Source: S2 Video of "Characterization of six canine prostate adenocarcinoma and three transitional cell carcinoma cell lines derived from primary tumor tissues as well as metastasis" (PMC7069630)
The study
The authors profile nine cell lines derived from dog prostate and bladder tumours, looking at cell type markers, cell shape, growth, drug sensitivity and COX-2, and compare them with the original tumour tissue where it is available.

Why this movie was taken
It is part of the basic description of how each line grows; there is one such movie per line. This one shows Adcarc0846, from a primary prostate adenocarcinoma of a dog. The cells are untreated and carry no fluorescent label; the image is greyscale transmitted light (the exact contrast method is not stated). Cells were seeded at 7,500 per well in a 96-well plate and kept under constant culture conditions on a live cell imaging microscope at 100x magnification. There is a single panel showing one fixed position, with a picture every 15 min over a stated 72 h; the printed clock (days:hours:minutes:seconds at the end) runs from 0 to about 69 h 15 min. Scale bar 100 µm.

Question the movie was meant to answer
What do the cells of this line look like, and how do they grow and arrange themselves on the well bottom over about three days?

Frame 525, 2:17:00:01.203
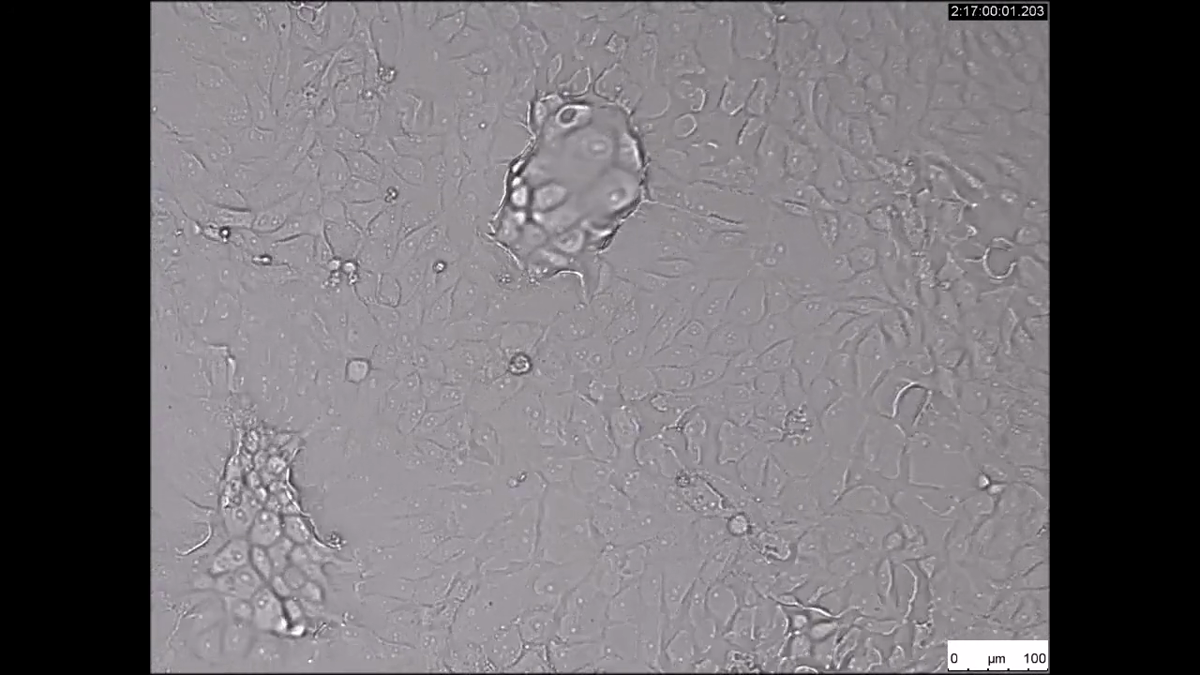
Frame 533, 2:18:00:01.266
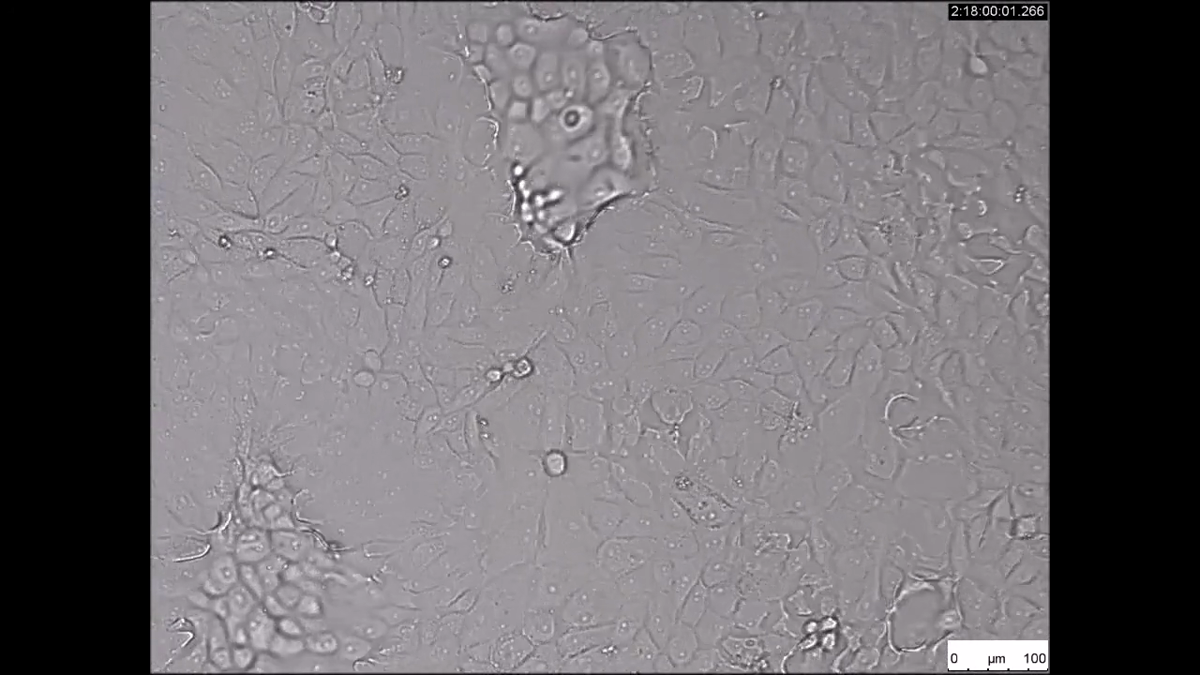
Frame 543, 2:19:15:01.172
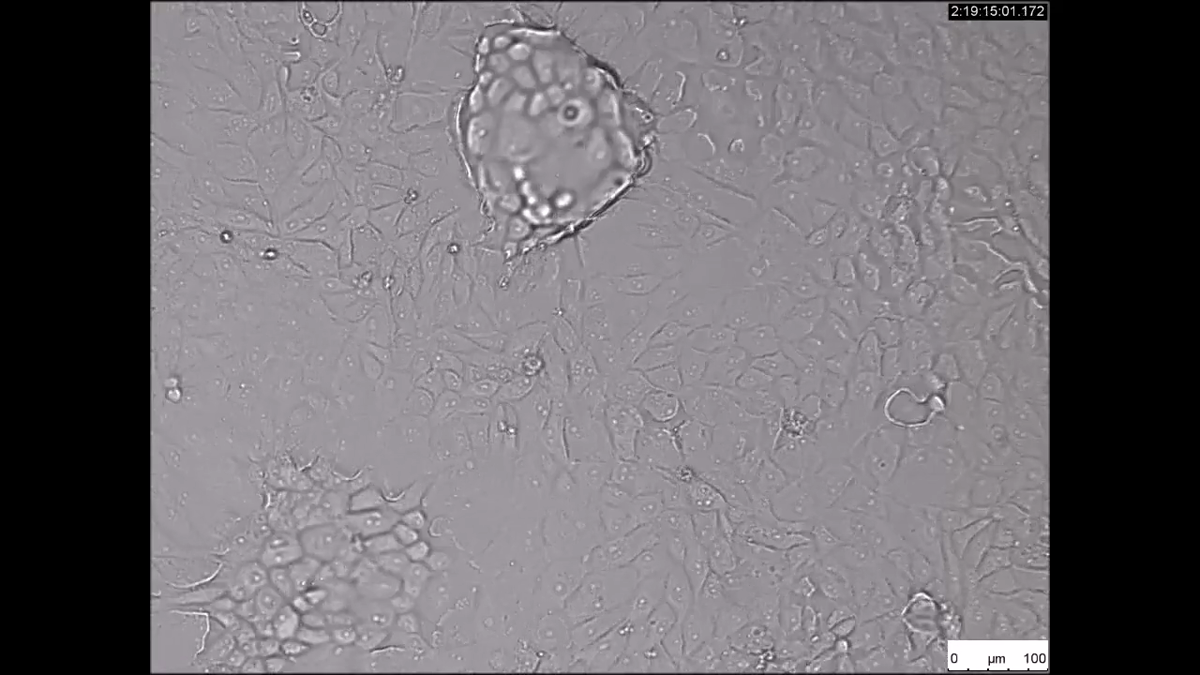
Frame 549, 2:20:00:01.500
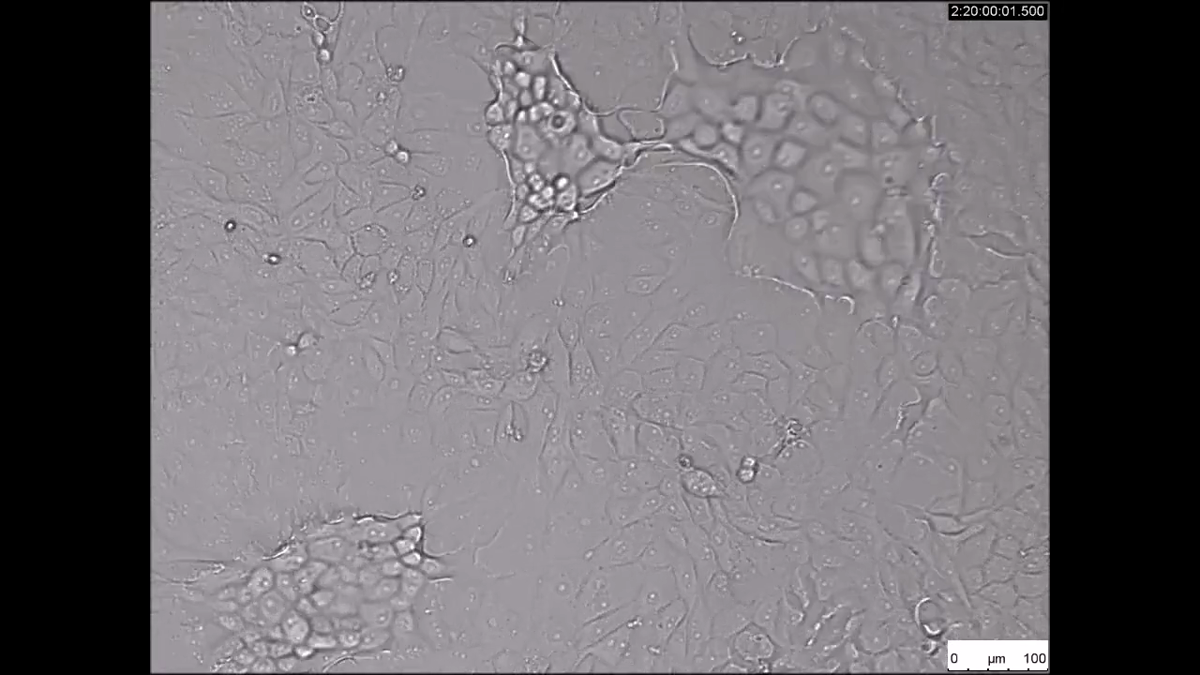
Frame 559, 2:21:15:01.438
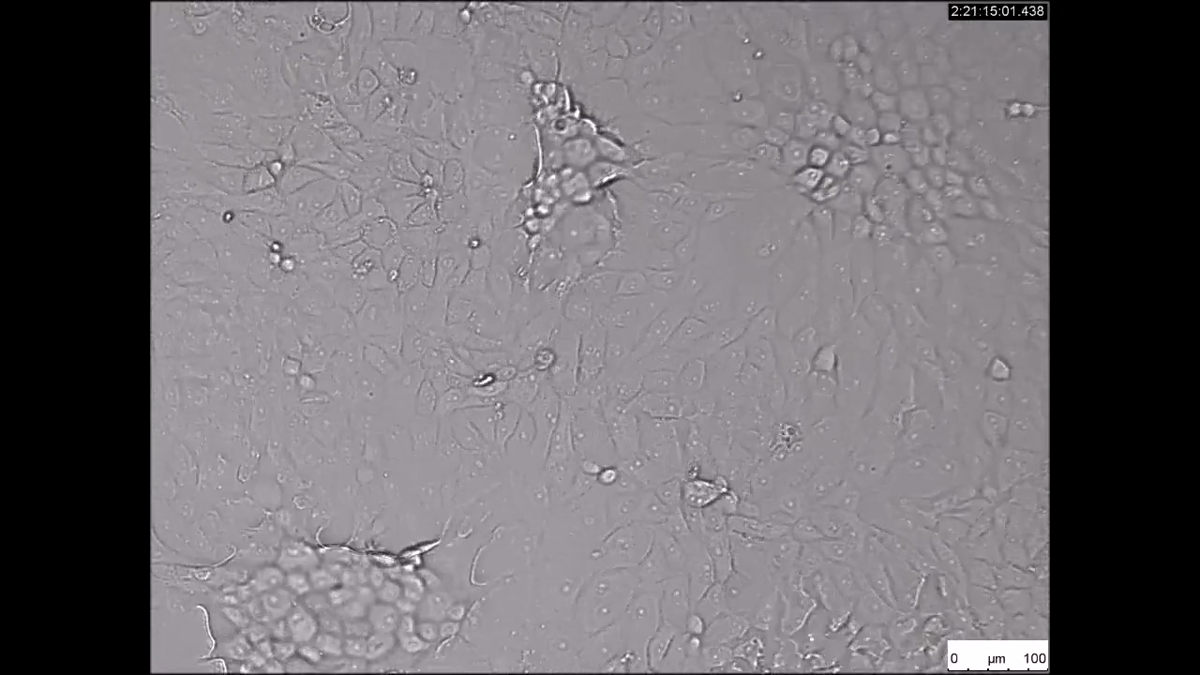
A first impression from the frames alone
One dome collapses as a larger, flatter one rises beside it, joined by a narrow stalk: possible hand-off of fluid. Seen: at frame 543 the upper dome is round with a thick rim. At frame 549 it is a narrow crumpled group, joined by a thin stalk to a much broader lifted field of evenly spaced polygons. By frame 559 the stalk is gone and the new field lies nearly flat, while the narrow group stays bunched. Inference: fluid may have burst sideways under the sheet instead of leaking into the medium, re-using the same volume to peel new ground. Dome collapse through a leak is known in other epithelia; lateral transfer between neighbouring domes would be a more unusual route, and it would mean one dome can seed the next.

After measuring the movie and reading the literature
A collapsing cell blister seems to feed another
In a sheet of dog prostate cancer cells, one raised blister shrank to about a third of its footprint while a broader one spread sideways from its edge, which suggests, but does not prove, that trapped fluid moved along under the sheet.

The key tests could not be made from this movie. It has no height, dye or pressure, so whether fluid passed from one dome to another is untested. What can be checked is order, place and footprint.

By the third day Adcarc0846 forms a nearly closed sheet, parts of which rise as domes. The paper speaks of 'piles', but the raised cells remain a single mosaic and the ground later looks flat again.

The reported event is real. Each picture is stored twice, giving nine time points 15 min apart. At frame 543 the upper dome covers about 31,600 µm². One time point later a blurred patch of 12,700 µm² has lifted at its right rim and the dome is down to 25,100. By frame 551 the patch covers 60,400 and the dome 13,700, its cells bunched. The join narrows to a stalk, then strands, then vanishes.

A second dome, lower left, does something similar: from 481 to 491 the old part falls from 16,200 to 6,400 µm² while an adjoining lobe grows to 35,200. That makes two events in two domes of one movie; the stalk occurs in one. Five other movies showed none on sampled frames.

Several results count against a simple hand-off. In the second event the old part shrank by about 5,300 µm² before the lobe appeared. Total raised footprint grows about 2.4-fold and 2.6-fold, so the new fields are shallower or gained fluid. The first new field keeps growing when only strands remain. About four further shrinkages have no visible successor, and the upper dome first rose with no visible source. Loss of fine texture supports lifting inside the traced field, but fixed boxes agree only in part.

I still favour sideways flow for the first event, at about 0.6: the lift begins at the shared rim, in the same interval, and moves away. A leak with separate pumping next door, or contraction of the bunching cells, could produce much of the picture.

The nearest paper I opened (PMC10329037) shows fluid-driven delamination and fluctuating domes in MDCK sheets with fixed footprints. What is left as new is a dome extending from, or pinching off, a shrinking parent on an unpatterned surface. In the source paper I opened Fig 1 and S1 Table; neither shows living growth, and by caption no other figure does. I rate it a new case of a known kind: two clear events with a plausible, unproved cause.

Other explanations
1. Leak into the medium plus independent pumping next door: about 0.2. For: about 4 shrinkages without a visible successor; event 2 loses area before it gains; the upper dome itself rose at 503-509 with no visible connection. Against: the new lift starts at the old rim in both traced events.

2. Cell contraction as the sole driver: about 0.12. For: the old cells bunch and the stalk looks taut. Against: the far edge advances away and event 1's field stays raised after the stalk thins. Contraction may still help to expel fluid.

3. Solid piling, the paper's word: below 0.05. The raised cells are a single mosaic, and ground goes back to flat sheet.

4. Focus drift, stage jump or splice: below 0.03. Control texture stays at 5.2-6.0 and drift is small.

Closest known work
Nearest paper opened: PMC10329037 (passages). MDCK sheets, also dog epithelium, pump osmolytes, delaminate from low-fibronectin areas, form pressurised domes and fluctuate in volume. Same: fluid-driven lifting and changing inflation. Differs: footprints are fixed by patterning, and the passages read report no transfer to a neighbour. Left as new: a new lift growing from the rim of a shrinking dome on an unpatterned surface, with a pinching stalk in one case.

PMC10690596 (opened at passages): AFM of fluid-filled domes, stiffening of dome cells; no passage on transfer returned.

Seen only as search entries, not opened: PMC8445475, theory of hydraulic exchange between embryo lumens; PMC10656516, hydraulic opening of vesicle adhesions; PMC6398478, contractile detachment of MDCK sheets, relevant to rival 2.

Ten open-paper searches cannot cover older dome literature.

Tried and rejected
Focus drift, stage jump and splice: rejected. Footprint as a stand-in for volume: rejected, height unknown and totals rise 2.4-2.6-fold. 'Too fast for pumping': dropped, since the upper dome rose quickly with no visible source. Defocus as a height scale: uncalibrated, and fixed boxes agreed only in part. Same onset in both events: dropped, holds in 1 of 2. Other lines: not seen on sampled frames.

